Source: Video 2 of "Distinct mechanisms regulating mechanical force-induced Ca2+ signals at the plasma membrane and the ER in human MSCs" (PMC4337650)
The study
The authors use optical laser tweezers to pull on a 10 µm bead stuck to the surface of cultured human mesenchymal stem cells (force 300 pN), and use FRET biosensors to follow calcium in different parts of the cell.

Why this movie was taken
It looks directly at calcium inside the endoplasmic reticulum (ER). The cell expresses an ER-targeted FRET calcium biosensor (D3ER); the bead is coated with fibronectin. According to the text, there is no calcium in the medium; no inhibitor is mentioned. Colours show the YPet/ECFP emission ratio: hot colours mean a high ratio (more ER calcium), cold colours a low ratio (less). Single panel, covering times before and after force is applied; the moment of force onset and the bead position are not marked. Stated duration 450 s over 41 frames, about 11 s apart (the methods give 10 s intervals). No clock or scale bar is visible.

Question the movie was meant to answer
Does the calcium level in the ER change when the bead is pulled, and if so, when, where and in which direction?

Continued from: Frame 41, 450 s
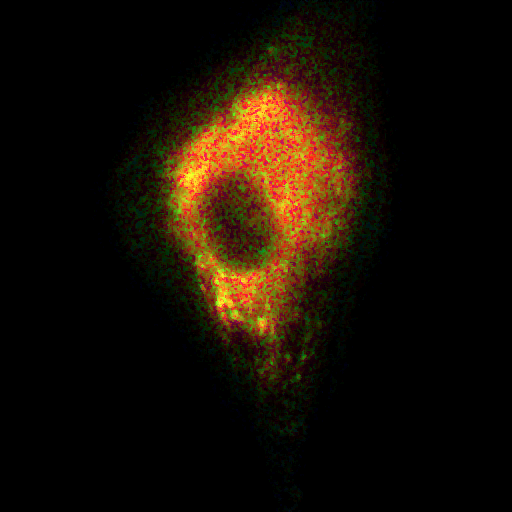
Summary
The stem cell stores calcium in a connected ER wrapped around its nucleus. SERCA pumps fill the lumen, while leak and release channels such as IP3 receptors let calcium out; D3ER reports the balance. From 0 to 180 s the store stayed well filled, with small reversible dips and a probable focus shift at 169 s, so uptake roughly matched leak despite calcium-free medium. A "Force" label appeared at 191 s and was gone by 248 s, so pulling probably began between 180 and 191 s. For nearly a minute the ER reading stayed in its resting range. It then fell broadly at 259 and 349 s, each time rebounding by the next frame, and at 281 s it was as high as at any time. Milder lowering came at 394–416 and 439–450 s. At both sharp drops the ratio over the nucleus rose, ER texture softened and the whole cell shifted, so part of each drop is probably optical; the whole-cell average also fell, which a mismatch of the two images does not readily explain. The store never visibly emptied.

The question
The movie answers this partly. The ER ratio falls after force onset, briefly rather than lastingly: at 259 and 349 s, about 70 and 160 s after the label, with no clear response before that. The share of the ER reading low rises from about a fifth to 43 and 41%; it never passed 23% at rest. The falls cover most of the network, strongest in the outer ER opposite the thick side and the clumps below the nucleus, with no front from one site. The direction fits calcium release. Single-frame recovery, the opposite change over the nucleus and the cell's movement leave the size and cause uncertain; a brief change in one channel's brightness cannot be excluded. The unmarked bead prevents relating the response to the pulling site.

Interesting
1. The ER may release calcium in pulses: the drops are 90 s apart. The study's companion movie shows another such cell with brief, repeated cytosolic calcium rises beginning about 115 s after its force label, though some came before force; stem cells from fat oscillate spontaneously at a mean 82 s interval (PMC4999807). Low to moderate confidence, since two events make no rhythm. The cell's two largest shifts coincide with the drops, so released calcium may drive contraction, or movement may create the drops. Test with faster recording of D3ER and a cytosolic sensor, plus a calcium-insensitive FRET control, IP3-receptor block, myosin inhibition and unpulled cells.

2. The store recovers without outside calcium, as at 270 and 360 s. If the drops are real, SERCA is probably recapturing released calcium before the plasma membrane exports it. Low confidence, because refilling within 11 s is fast; full emptying of the ER in another cell line took 60–120 s (PMC5038697). Thapsigargin before pulling should abolish recovery, while an optical artefact would still rebound.

3. A low-ratio spot sits at the nucleus's lower edge from the first frame, fading when focus changes. It is probably a granule or autofluorescent body; a depleted ER pocket is less likely. High confidence that force did not create it. Test with z-stacks, lysosome and ER markers, and imaging of untransfected cells.

